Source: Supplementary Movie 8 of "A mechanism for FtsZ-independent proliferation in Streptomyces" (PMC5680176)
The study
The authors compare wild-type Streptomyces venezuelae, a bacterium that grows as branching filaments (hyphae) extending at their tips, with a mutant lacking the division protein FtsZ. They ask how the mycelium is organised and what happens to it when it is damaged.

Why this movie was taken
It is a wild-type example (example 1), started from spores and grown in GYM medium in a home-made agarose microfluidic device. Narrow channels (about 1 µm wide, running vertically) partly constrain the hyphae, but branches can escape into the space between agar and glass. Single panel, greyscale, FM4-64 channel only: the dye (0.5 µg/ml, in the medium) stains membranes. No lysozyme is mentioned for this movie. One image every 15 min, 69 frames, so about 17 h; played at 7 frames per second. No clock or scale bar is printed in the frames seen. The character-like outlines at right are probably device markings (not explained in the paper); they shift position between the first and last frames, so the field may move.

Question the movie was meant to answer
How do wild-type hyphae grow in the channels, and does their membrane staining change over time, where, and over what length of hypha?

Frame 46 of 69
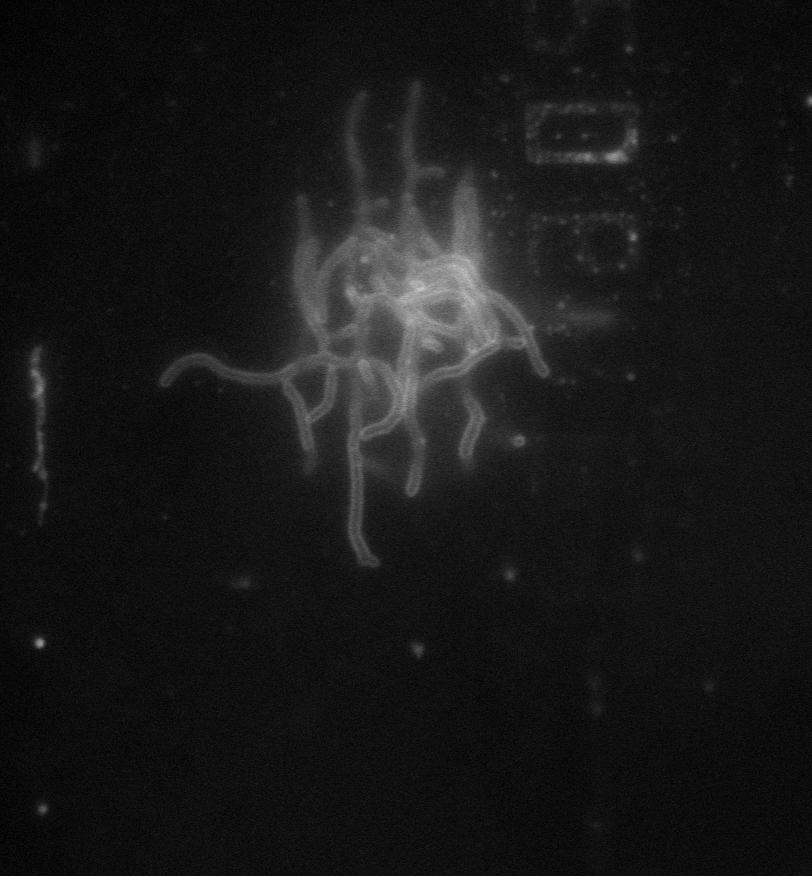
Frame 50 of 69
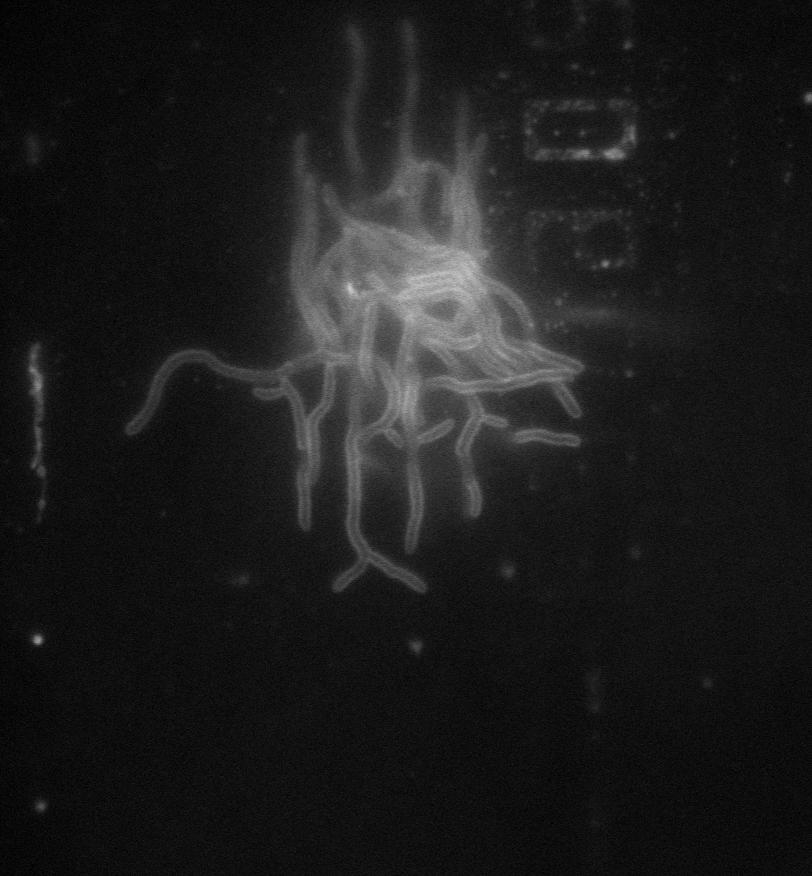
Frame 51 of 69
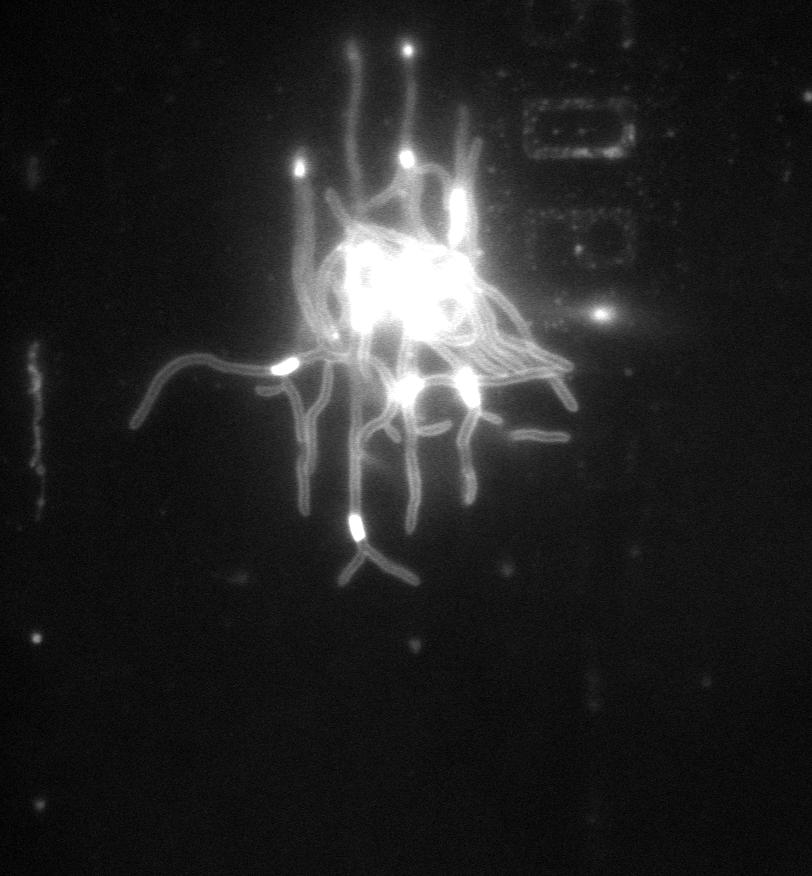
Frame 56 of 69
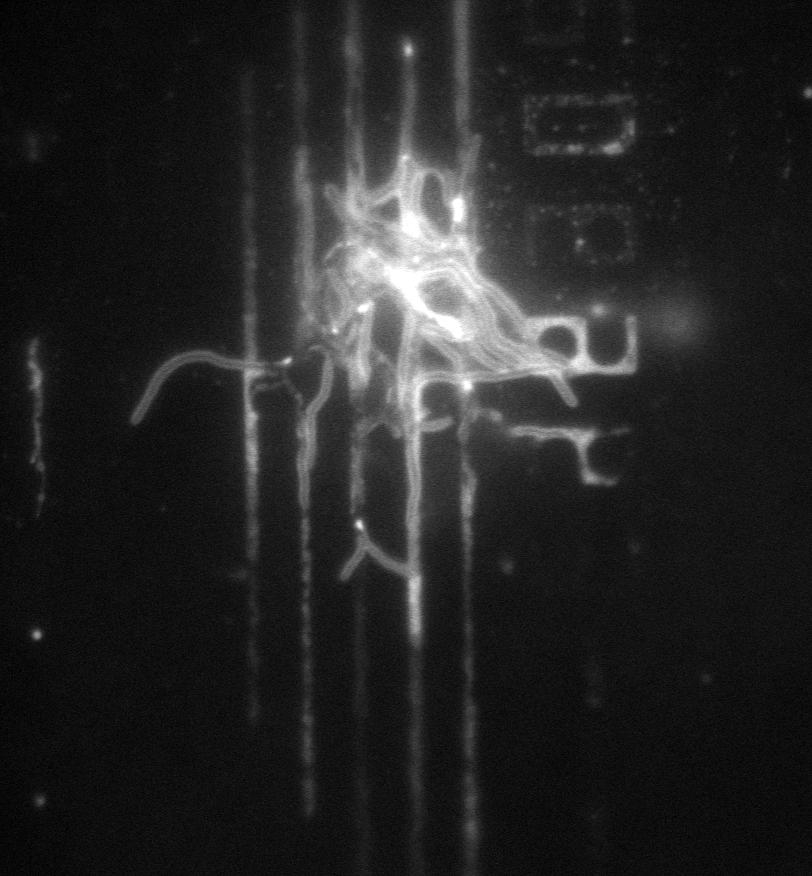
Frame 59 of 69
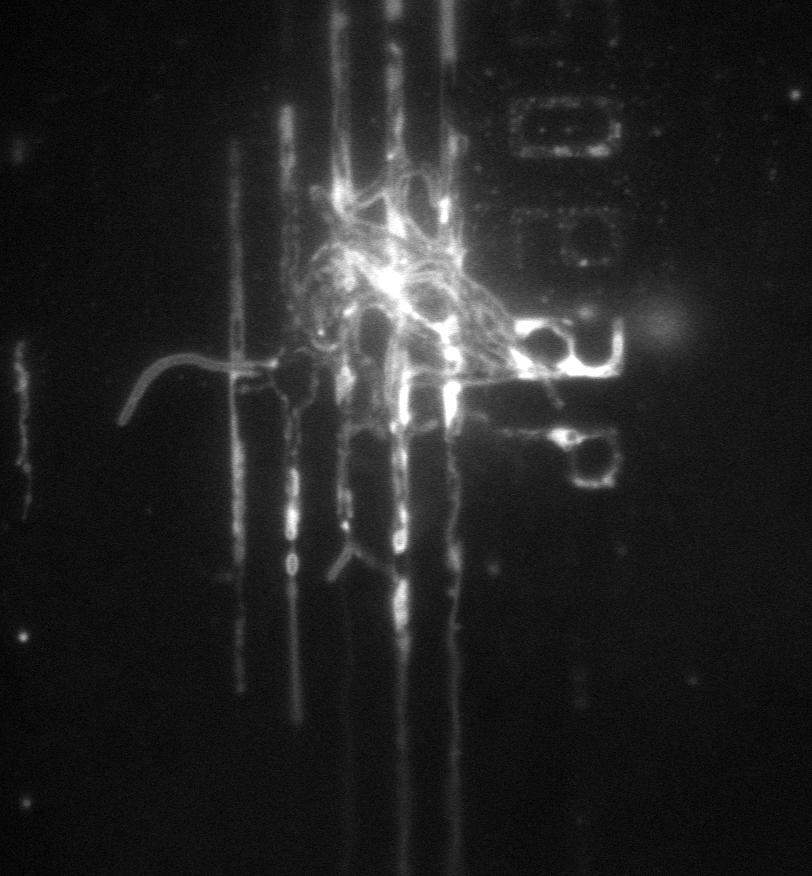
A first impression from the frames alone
Sharp-ended bright membrane stretches appear without any visible septum. Seen: bright stretches about two to four hyphal widths long have abrupt ends, often lie near branch points, and shrink to spots by frame 55 as debris escapes. No crossbar is visible in the neighbouring well-focused hyphae. Established: cross-membranes that block diffusion without FtsZ have been reported in another Streptomyces (PMC4909990). Inference: these could be cross-membranes, membrane stacks or vesicle plugs formed or exposed on injury, so compartment-like behaviour may exist without division septa.

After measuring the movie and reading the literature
Dying filaments briefly form sharp-edged bright membrane patches
In two of two colonies that appear to be the division-less mutant (one in a file labelled wild type), short sharp-edged patches of intense membrane stain appear within one 15-minute frame at the onset of colony death, and most that could be followed then shrink; whether they block anything is untested.

No test here can show what the bright stretches are or whether they block anything: that needs electron tomography, a leakage assay and unsaturated imaging. What can be said is narrower.

Stretches do appear abruptly. Saturated pixels rise from 0 to about 12,000 between frames 50 and 51 with a constant background. Of five named sites, two (arm and trunk) are isolated enough to measure. Both are about 32 px long, 2.5-3 hyphal widths, last three frames, and shrink about sevenfold to eightfold in area at frame 54. The upper-right stretch does not shrink on that schedule, being 334 px at frame 56, and the sites below the core are confounded by glow. No lumen peak precedes the stretches in either traced hypha, while the same measure finds septa in brighter wild-type hyphae.

The label is misleading. The file called Movie 7 is bright field of this colony and is assigned to the delta-ftsZ mutant. The file called Movie 6 is septate wild type containing the event of Fig. 2a-c, credited in the text to Movie 8. This colony is therefore very probably the mutant, which explains the missing septa.

So corrected, the finding is mostly known. The paper reports dye surges and membrane accumulations on lysis, shows them in the mutant (Supp. Fig. 2b) and calls them products of death. Here, stretches coincide with a 1.5-fold dye rise and growth arrest in the arm. The second mutant colony repeats the onset at frame 45: 6 of 7 components are gone or residual one frame later, but one grows, some sites re-brighten at frame 49, and the first shrinkage precedes widespread debris. Shrinkage is thus not firmly tied to escape of debris.

Timing and uneven collapse are what remains. Most bright-field darkness persists at onset (an 8% fall in dark area at frame 51) and fades mainly between frames 56 and 62. In the trunk, membrane on the core side of the spot collapses at frame 56 while one of two fork branches stays smooth to the end. In the arm, the core side goes at frame 55 and the tip side from frame 60, but the boundary is about 30 px from the spot, at a debris-filled channel. A branch with no visible spot also outlasts its neighbour. One of two hyphae is weak support for plugs, and narrow branch bases explain it as well.

FtsZ-independent barriers and short, strongly stained segments are published in S. coelicolor (PMC4990651, PMC4909990). I favour death-associated accumulation (about 70%) over barriers formed or exposed on injury (15%).

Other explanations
1. Membrane barriers or plugs made or exposed on injury: about 15%. No permeability test. For: in 1 of 2 traced hyphae (trunk) the wall signal core-side of the residual spot collapses at frame 56 (98 to 58) while the segment beyond falls only 77 to 71, and 1 of 2 fork branches stays smooth to frame 69. Against: the other fork branch fades by frame 58; in the arm the boundary lies about 30 px tipward of the spot, where a debris-filled channel crosses; a nearby branch without a visible spot also outlasts its neighbour in frames 55-56, so staggered collapse needs no spot; dye rises on both sides; bright-field darkness fades along both. Narrow branch bases are an alternative.
2. Pre-existing cross-membranes lit by dye: about 7%. No lumen peak in 2 of 2, but sensitivity to faint membranes is unproven.
3. FtsZ septa: under 3%.
4. Overlap or defocus: under 3% for arm and trunk; open for the three sites near the core.
5. Gain, clipping or splice as cause: under 2%; clipping does exaggerate edges.

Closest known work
Nearest: PMC5680176 (source, opened): same phenomenon, same mutant, same death-product reading. Left as new: frame-by-frame timing in two colonies, and uneven collapse in one.
PMC4990651 (passages opened): S. coelicolor segments of about 1 um differing in permeability; strongly FM5-95-stained, electron-lucent segments with vesicles and invaginations, linked to programmed death; barriers not dependent on FtsZ. Differs: other species, no comparable time lapse of these stretches in the passages read.
PMC4909990 (passages opened): cross-membranes in S. coelicolor and S. albus; delta-ftsZ S. coelicolor one per 7.16 um; 29% impermeable to GFP overall, 77% of those targeted without wall. Differs: presented as features of growing hyphae; permeability is untested here.
PMC8748795 (abstract only): S. venezuelae sepX mutants lack cross-walls; the abstract mentions no such patches.

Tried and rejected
Gain change: rejected. Crossbars beforehand: none found in 2 of 2 hyphae, against a septate control with brighter stain. Main movie as wild type: rejected by paired bright field. Main movie as a copy of the Movie 5 or 7 file: rejected. All stretches shrinking by frame 55: not supported. Residual spot as collapse boundary: 1 of 2. Shrinkage caused by debris escape: not supported by Movie 5. FM-dye foci as a death artefact outside Streptomyces: one search, nothing close. On re-check no tool calls remained, so missing tests and Fig. 4 could not be added; changes come from re-reading earlier outputs.

